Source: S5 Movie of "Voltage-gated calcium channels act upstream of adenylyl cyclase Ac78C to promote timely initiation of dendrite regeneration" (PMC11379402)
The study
The authors use a pulsed UV laser to cut axons or dendrites of sensory neurons in living, unanaesthetised Drosophila larvae, film calcium and cAMP sensors, and test what these signals do in the injury response and in dendrite regrowth.

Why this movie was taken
It is a representative axon-cut recording from a set comparing axon, dendrite and sham cuts. It shows the cell body of one class IV (ddaC) nociceptive neuron in a third-instar larva, probably a control animal (the caption names no RNAi). The neuron expresses Flamindo2 (grey), a cAMP sensor that gets dimmer when cAMP rises; light exposure can also bleach it. The axon was cut near the cell body. Cutting and imaging could not be simultaneous, so confocal recording began about 3-6 s after the cut; whether the frame marked 0 sec is the first frame after the cut or a pre-cut image is not stated. Frames are about 1.8 s apart, 0 to 302 s by the printed clock; a few out-of-focus frames may have been removed. Scale bar 5 µm.

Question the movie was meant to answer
Does the cAMP sensor signal in the cell body change after axon injury, and if so, when and in which direction?

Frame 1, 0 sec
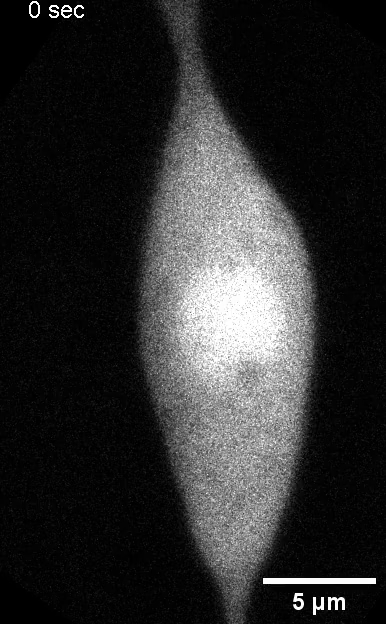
This spindle-shaped cell body belongs to a class IV ddaC neuron, a nociceptor whose dendrites branch beneath the larval epidermis and whose axon carries harsh-touch, heat and intense short-wavelength light signals to the ventral nerve cord. A process leaves each tapered end, but this view alone does not show which is the axon, and the cut lies out of sight.

In neurons generally, adenylyl cyclases make cAMP, phosphodiesterases remove it, and PKA is a main effector. Severing an axon lets calcium in and depolarizes the cell, and calcium can stimulate some cyclases. The experiment asks whether that distant injury changes cAMP in the soma. Because Flamindo2 dims as cAMP rises, a cAMP increase would appear as a loss of signal, which bleaching could mimic.

For now the soma looks intact, with smooth outlines and no blebbing or swelling. Sensor fills the cytoplasm fairly evenly and is much brighter in a rounded central region about 4–5 µm across, probably the nucleus, where the sensor has probably accumulated; this need not mean lower cAMP there. That region is near saturation, so the cytoplasm may reveal small changes better. One frame gives no direction of change, and may not be a pre-injury baseline.

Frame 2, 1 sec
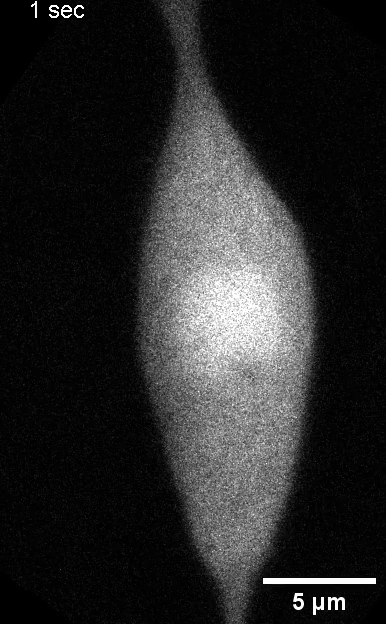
The neuron's Flamindo2 signal falls by about 14% in the cytoplasm within a single frame, in the direction expected if cAMP is rising in the soma. The probable nucleus loses at least 9%, and probably more, because much of it was saturated at the start and part of its centre still is. Cytoplasm along the whole soma drops by nearly the same fraction, which would fit a cell-wide cAMP rise. cAMP is small enough to pass through nuclear pores, so the nucleus could share in it.

One step cannot settle the cause. Citrine-type fluorophores, like the one in Flamindo2, can lose some signal quickly when illumination begins. Flamindo2 is also pH-sensitive (PMC4069001), so a change in pH after injury could shift its brightness without any change in cAMP. If the 0 sec image was taken before the cut, this step would also span the injury. The soma keeps its outline, so swelling is unlikely to have diluted the sensor.

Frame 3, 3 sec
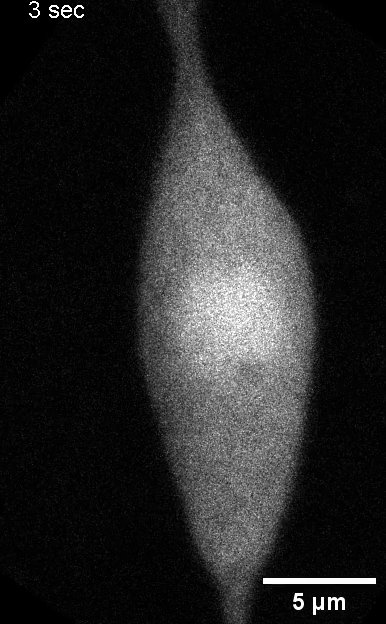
The neuron's Flamindo2 signal falls again, by about 13% in the cytoplasm and 11% in the probable nucleus, so the first drop was not a one-frame flicker. If cAMP is responsible, cyclases are still outpacing phosphodiesterases in the soma several seconds after the cut. No front sweeps in from either process. That says little about where the signal began: in the companion axon-cut calcium recording, calcium enters from the axon end and fills the soma within about two seconds, so a similar front could have passed here before imaging started.

The small sensor-poor spot at the edge of the probable nucleus, perhaps an organelle or part of the nuclear border, stays in place, and the soma keeps its outline. That makes a focus shift a weaker explanation for this step. Bleaching remains possible, because it too would dim the whole soma progressively. A later recovery of signal would favour a transient cAMP rise, although some citrine-type light-induced dimming is also reversible.

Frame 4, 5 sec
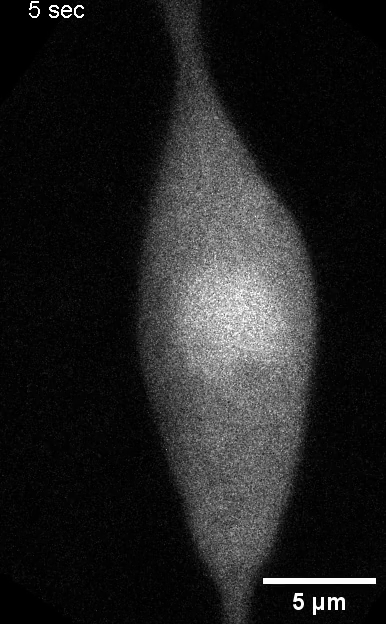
The neuron's Flamindo2 signal keeps falling steeply, by another 11-14% in the cytoplasm and about 8% in the probable nucleus, which remains the brightest compartment. The soma's cytoplasm is now down by about a third. The loss is similar at both ends of the soma, which suits cAMP made across the soma or already spread through it, since diffusion could probably even out cAMP over these few micrometres within a frame or so. That speed also means the even decline says little about whether cAMP came from the cut axon or was made locally, for instance by calcium-stimulated cyclases.

Bleaching would also dim both compartments together, so the cause stays open. The sensor-poor spot at the nuclear border looks less distinct, so a slight focus change may contribute, though the loss is too large and even for that alone. The soma's outline holds, with no sign of swelling or blebbing.

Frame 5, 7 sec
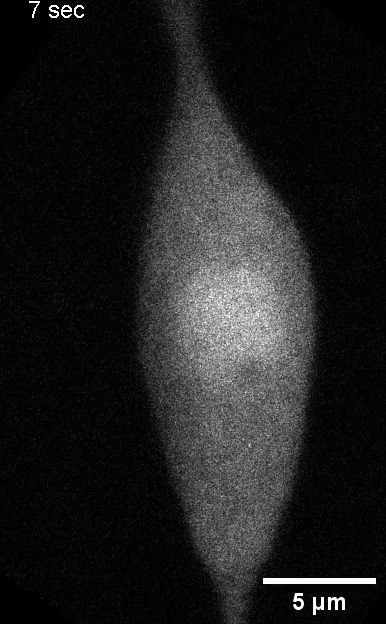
The neuron's Flamindo2 signal falls by a further 8-9% in both the cytoplasm and the probable nucleus, well beyond frame-to-frame noise. The cytoplasm is now about 40% below its 0 sec level. The steps are becoming smaller, about 14, 13, 12 and then 8% per frame, so the decline is slowing but far from finished. If cAMP is responsible, cyclases still outpace phosphodiesterases, by a shrinking margin. The sensor's own response would also flatten as more of it binds cAMP. Bleaching can give a similar curve, since a fast fraction may be lost first and a slower one later.

The sensor-poor spot at the nuclear border is distinct again, so its fading at 5 sec was probably a brief focus or position shift. The signal did not recover when the spot returned, which makes focus a poor explanation for the overall loss. The soma's outline is unchanged.

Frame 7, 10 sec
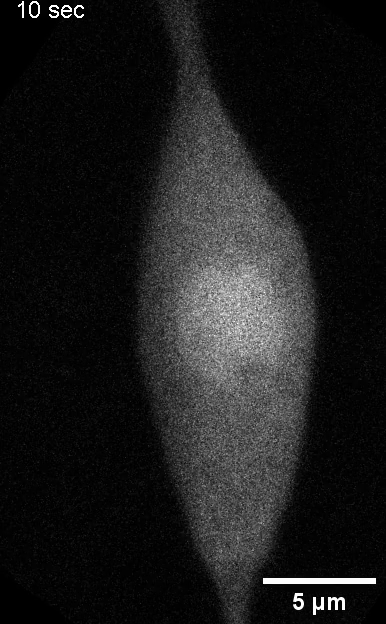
The neuron's Flamindo2 signal drops by another 11-13% over these three seconds in both the probable nucleus and the cytoplasm, and the cytoplasm is now close to half its 0 sec level. If cAMP is what dims the sensor, it is still climbing, with cyclases ahead of phosphodiesterases and no balance yet reached. The loss per frame, about 6%, is less than half that of the first step. A decline that slows steadily like this fits either a cAMP rise that is approaching its limit or a light-induced loss.

A third possibility is that the imaging light itself stimulates the cell: in other work, class IV neurons respond to noxious light (PMC4786431), and that could probably raise calcium and cAMP without any injury. The sham-cut recordings in this set are the control for both light effects. The soma still shows no swelling or blebbing.

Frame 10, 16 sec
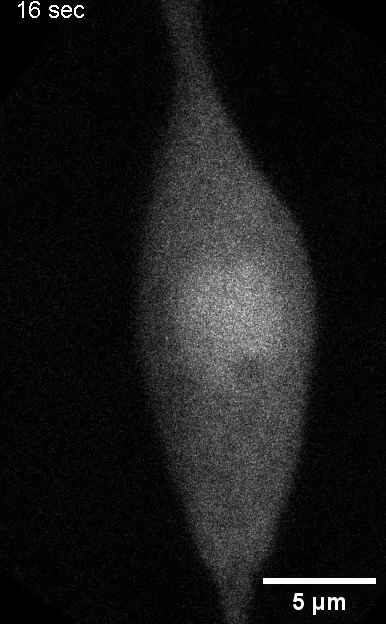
The neuron's Flamindo2 signal continues down, losing another 14-16% in the cytoplasm and 11% in the probable nucleus over six seconds, so the cytoplasm stands at about 45% of its 0 sec level. If cAMP is responsible, it is still rising in the soma about 20 s after the cut, with cyclases ahead of phosphodiesterases. The rate has eased to about 5% per frame. The nucleus still stands out from the cytoplasm, so there is no sign that the sensor is moving between compartments.

The sensor-poor spot at the nuclear border is now clearer and ringed by sensor on more sides, while one flank of the soma looks softer. The optical plane has probably shifted slightly, but both ends of the soma dim by the same fraction, so that is a small part of the loss at most. Bleaching would still fit. The soma shows no swelling or blebbing.

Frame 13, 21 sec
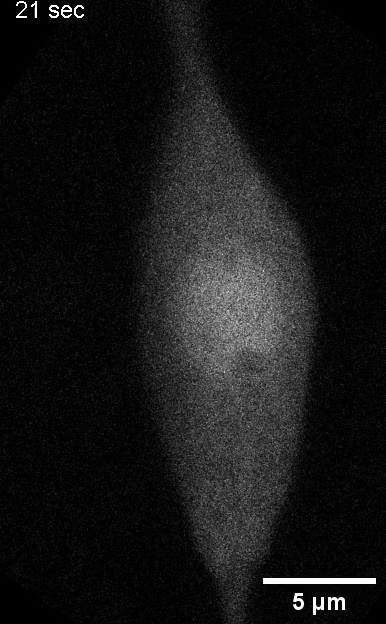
The neuron's Flamindo2 signal falls another 15-18% in the cytoplasm and about 12% in the probable nucleus, so the soma still shows no recovery and the cytoplasm is below 40% of its 0 sec level. The loss comes in even steps of about 4-7% per frame, with no burst. Over its first 20 s the decline therefore runs as one smooth, slowing fall, roughly as expected if cyclases were switched on early and phosphodiesterases are gradually catching up.

In cultured cells, saturating cAMP lowers purified Flamindo2 to about a quarter of its brightness, and forskolin dims it by about 70% within three minutes (PMC4069001). A loss of this size is therefore within the sensor's range, although the starting cAMP here is unknown and bleaching could contribute. One flank and the neck of one process look fainter and softer by 21 sec, so a slight change in optical plane probably adds a little. The soma shows no swelling or blebbing.

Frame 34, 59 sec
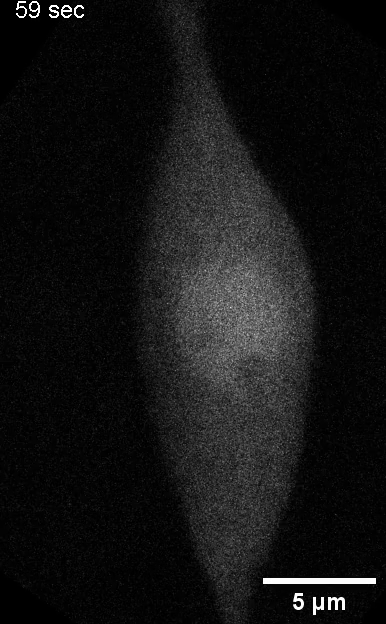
The neuron's Flamindo2 signal stops its steep fall at about 23 sec and then fades slowly, losing another 17-20% over the remaining half minute. At 59 sec the cytoplasm holds about a third of its 0 sec signal. If cAMP dims the sensor, synthesis by cyclases and breakdown by phosphodiesterases are now close to balance, with cAMP still edging upward. The response has lasted about a minute so far. Because the sensor may be approaching its floor, the slowing could also reflect sensor saturation.

The bend at 23 sec comes with a brief rise of about 3% as the soft flank sharpens again, so the last part of the fall before 21 sec probably included a small plane shift. The probable nucleus and the cytoplasm fade together and gradually, which steady bleaching would also produce. A dim patch in the probable nucleus varies, probably with the optical plane. The soma remains unswollen and unblebbed.

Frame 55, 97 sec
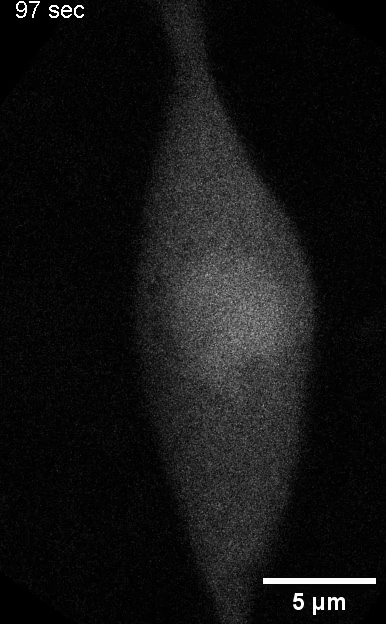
The neuron's Flamindo2 signal reaches its lowest level in this interval, about 31% of the 0 sec value in the cytoplasm and a third over the whole soma. It sinks a few percent more until about 75-95 sec and flattens, and the cytoplasm toward one process is already slightly brighter by 97 sec. If cAMP is responsible, synthesis by cyclases and breakdown by phosphodiesterases are in balance here, with cAMP at its peak in the soma. Saturating cAMP lowers purified Flamindo2 to about 25% (PMC4069001), so the sensor may be close to its floor and could hide the exact peak.

The near-flat signal under continued illumination means steady bleaching is slow, unless a small recovery offsets it. The nuclear border looks softer, but the probable nucleus keeps its brightness relative to the far cytoplasm, so there is no clear sign of sensor leaving it or of a nucleus-specific change in cAMP. The slight rise toward one process may partly be a shift in optical plane. The soma remains unswollen and unblebbed.

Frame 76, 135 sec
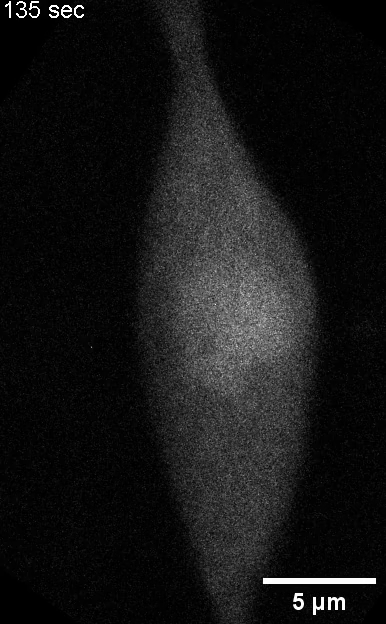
The neuron's Flamindo2 signal has turned upward: the cytoplasm at both ends of the soma and the probable nucleus each brighten by about 11-15% over these 38 s. A shared rise is what a fall in cAMP would produce, so phosphodiesterases have probably begun to outpace the cyclases about two minutes after the cut. The recovery is slow. It gains in 38 s only a small part of what was lost in the first 20 s, and if cAMP is the cause it still stands well above its starting level.

Irreversible bleaching cannot brighten a sensor, so it cannot explain this turn, although reversible light-induced dimming or fresh sensor arriving from the neurites could. The process at one end brightens and broadens rather more than the soma, so part of its gain is probably a shift in optical plane. The nuclear border remains blurred, so the nucleus has not brightened simply by coming into sharper focus. The soma remains unswollen and unblebbed.

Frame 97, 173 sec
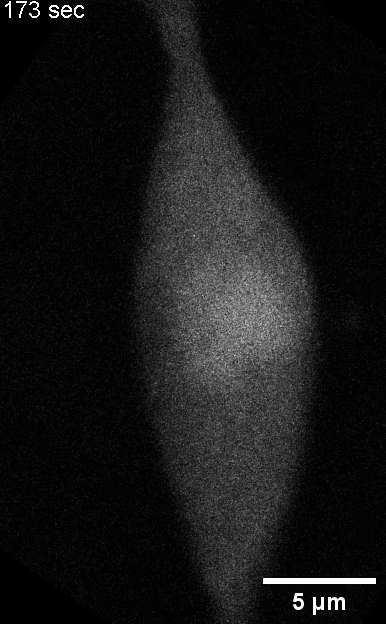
The neuron's Flamindo2 signal rises a little more, by about 5% in the probable nucleus and in the cytoplasm at the far end of the soma, and by about 8-15% in the cytoplasm toward the other process and in its neck. The recovery therefore continues at a slower pace, and if cAMP is falling, phosphodiesterases hold only a small advantage over the cyclases. The signal is still below half its 0 sec value almost three minutes after the cut, which would leave cAMP raised long enough for PKA to act on its targets, though nothing here reports PKA activity.

The stronger rise toward one process could mean that cAMP is clearing there first. It is more likely that this process is moving into the optical plane, since its neck also broadens. The probable nucleus keeps its contrast with the far cytoplasm, so net movement of sensor out of it remains unsupported. The soma shows no swelling or blebbing, and its small shifts probably reflect larval movement.

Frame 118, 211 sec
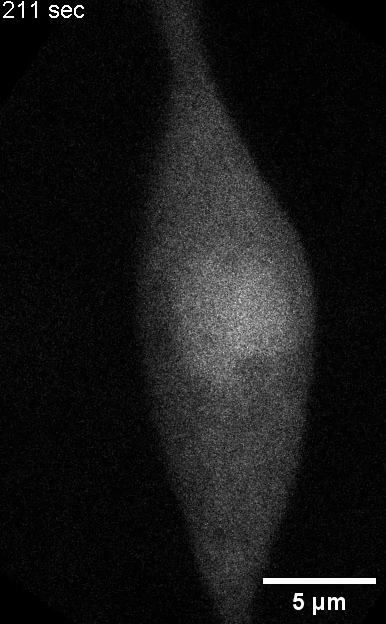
The neuron's recovery pauses in the cytoplasm: the Flamindo2 signal there is level at one end of the soma and falls by several percent toward the other process, while the probable nucleus brightens by about 8%. Most of the nuclear gain comes in one step near 184 sec, when the nuclear border sharpens and a sensor-poor notch beside it reappears, perhaps the spot seen early on. The optical plane has probably moved back through the nucleus and away from the process, which would brighten one and dim the other. Neither change need report cAMP.

Averaged over the soma the signal is unchanged, so cAMP has probably not moved far in either direction, with cyclases and phosphodiesterases again near balance. The gain made since 97 sec is kept: the cytoplasm at the far end is still about a fifth brighter than it was then. The soma remains unswollen and unblebbed.

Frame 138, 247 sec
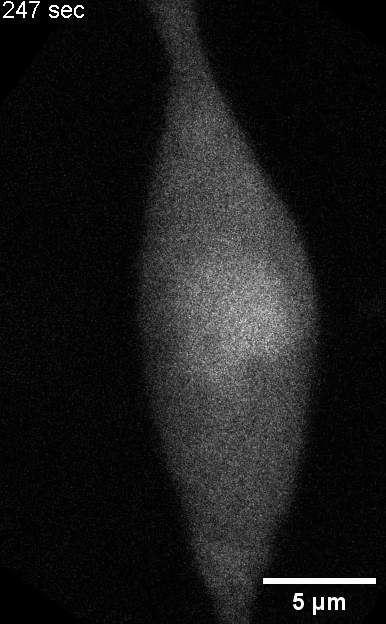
The neuron's recovery resumes in this interval: the Flamindo2 signal in the cytoplasm climbs by about 16-22% along the whole soma, mostly from about 220 sec onward, and the probable nucleus gains about 8%. A fall in cAMP should relieve the sensor in both compartments, so phosphodiesterases have probably gained on the cyclases again. The soma is now at nearly half its 0 sec level, a little over four minutes after the cut.

The nucleus lags the cytoplasm, and its border softens slightly as the flank that was soft at 211 sec brightens. A shift of the optical plane back toward the cytoplasm therefore probably exaggerates the difference. It does not account for the whole change, because the far end of the soma brightens as well and the nucleus does not dim. Slower clearing of cAMP from the nucleus is possible but not shown. The soma remains unswollen and unblebbed.

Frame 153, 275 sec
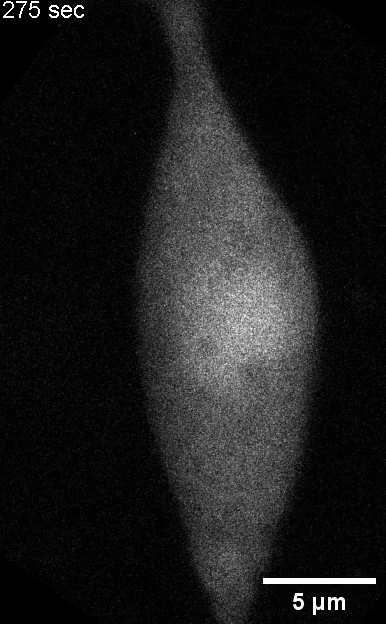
The neuron's Flamindo2 signal keeps rising, now at the same pace in both compartments: about 14% in the probable nucleus and 11-15% in the cytoplasm over 28 s, well above flicker. Both compartments recovering together is what falling cAMP would give, with phosphodiesterases ahead of the cyclases, and irreversible bleaching cannot brighten a sensor. The rise is spread over the whole interval, with a somewhat quicker nuclear gain near 270 sec as its border and notch become more distinct. The optical plane may add a little there.

A shift through the nucleus should not also brighten the cytoplasm at both ends of the soma by the same fraction, so focus is unlikely to be the main cause. Fresh sensor diffusing in from the neurites, or recovery from reversible light-induced dimming, could still contribute. The signal remains just over half its 0 sec level, so any cAMP rise has reversed only in part. The soma remains unswollen and unblebbed.

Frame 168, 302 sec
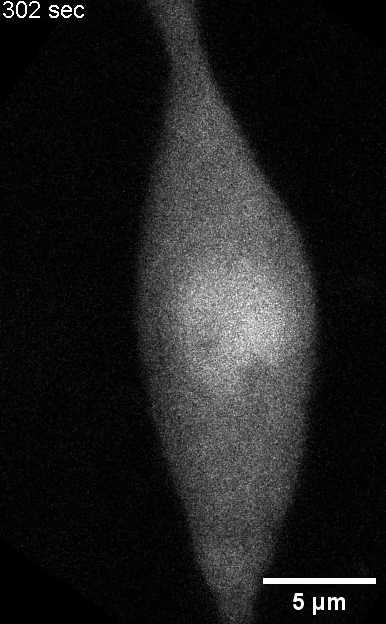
The neuron's Flamindo2 signal is still climbing when the recording ends, by another 10% in the probable nucleus and about 4-12% in the cytoplasm. It finishes at about 59% of its 0 sec level over the whole soma, having risen about 1.8-fold from its lowest point. The nuclear border and the notch beside it are about as sharp as at 211 sec, yet the nucleus is over a third brighter and the far cytoplasm about half brighter than then. Focus therefore cannot explain most of the recovery.

Over the whole movie, the soma loses about 60% of its signal in 20 s, bottoms at about 75-95 sec, and then recovers slowly. That fits a fast cAMP rise, driven by cyclases outpacing phosphodiesterases, followed by gradual clearance. A fluorophore that simply bleaches would not come back. Reversible light-induced dimming, a pH change, or light exciting the cell could mimic part of the curve, so attributing it to axon injury depends on the sham cuts. The soma remains unswollen and unblebbed throughout.

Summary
This class IV nociceptor probably balances cAMP synthesis by adenylyl cyclases against breakdown by phosphodiesterases. In class IV neurons, injury raises soma calcium within seconds (PMC3264548), and calcium can stimulate some cyclases. Flamindo2 dims as cAMP rises.

The soma's Flamindo2 signal fell by about 14% in the first frame, by 40% in the cytoplasm by 7 sec and by about 60% by 21 sec, in the cytoplasm and the probable nucleus together, with no visible front. After a bend at 23 sec it faded slowly to its lowest level, about a third of the 0 sec value, at about 75-95 sec. It then recovered in both compartments: up about 13% by 135 sec, a slower rise to 173 sec, a pause to 211 sec, and a clear climb to the end. At 302 sec it stood at about 59% of its 0 sec level, about 1.8 times the lowest point and still rising. This fits a fast cAMP rise, a peak at just over a minute and slow clearance. The soma neither swelled nor blebbed.

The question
Yes, the cell-body signal changes. It decreases, the direction of a cAMP rise, from the first frame and mostly within 20 s, as the 0, 7 and 21 sec frames show; it is lowest between 59 and 97 sec. It then reverses, as 97, 247 and 302 sec show.

The cause is not fully settled. Irreversible bleaching cannot explain the recovery, and focus does not: the nuclear border is equally sharp at 211 and 302 sec while both compartments brighten. In companion recordings, a dendrite-cut neuron also dims to about 55% and recovers past its start. A dendrite-cut neuron with the cyclase Ac78C knocked down changes by only about 10% in the cytoplasm and 15% in the nucleus. If imaging was comparable, light-induced loss is a small part of the drop. Light exciting the neuron, or a pH change acting on this pH-sensitive sensor (PMC4069001), is not excluded. Whether 0 sec precedes the cut is unknown, so some of the drop may be missing. Attribution to axon injury needs the sham cuts.

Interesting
1. The cAMP response, if that is what this is, far outlasts the calcium signal. In the companion axon-cut recording, soma calcium peaks within about 3 s and has mostly decayed by 60 s, whereas Flamindo2 is only then near its lowest. Calcium may start cyclases whose product clears slowly. Confidence is moderate, because these are different cells. Test by imaging calcium and cAMP in one neuron, with phosphodiesterase and cyclase knockdown.

2. The probable nucleus dims and recovers almost in step with the cytoplasm. In cultured cells, cAMP made at the plasma membrane reaches the nucleus late or not at all (PMC4069001), so this neuron may pass cAMP to its nucleus quickly. In flies, PKA is needed for the injury kinase Wnd to be induced in crushed motor axons (PMC4896747), so such a signal could matter for regrowth. Confidence is high for the shared change, low for the cause. Test with nucleus-targeted cAMP and PKA sensors and a cAMP-insensitive control.

3. At its lowest the cytoplasm keeps about 31% of its signal, close to the 25% that purified Flamindo2 keeps in saturating cAMP (PMC4069001). The sensor may therefore be near its floor and may hide the true peak. Confidence is low to moderate, because the starting cAMP is unknown and some bleaching is likely. Test with a lower-affinity sensor and a forskolin calibration.

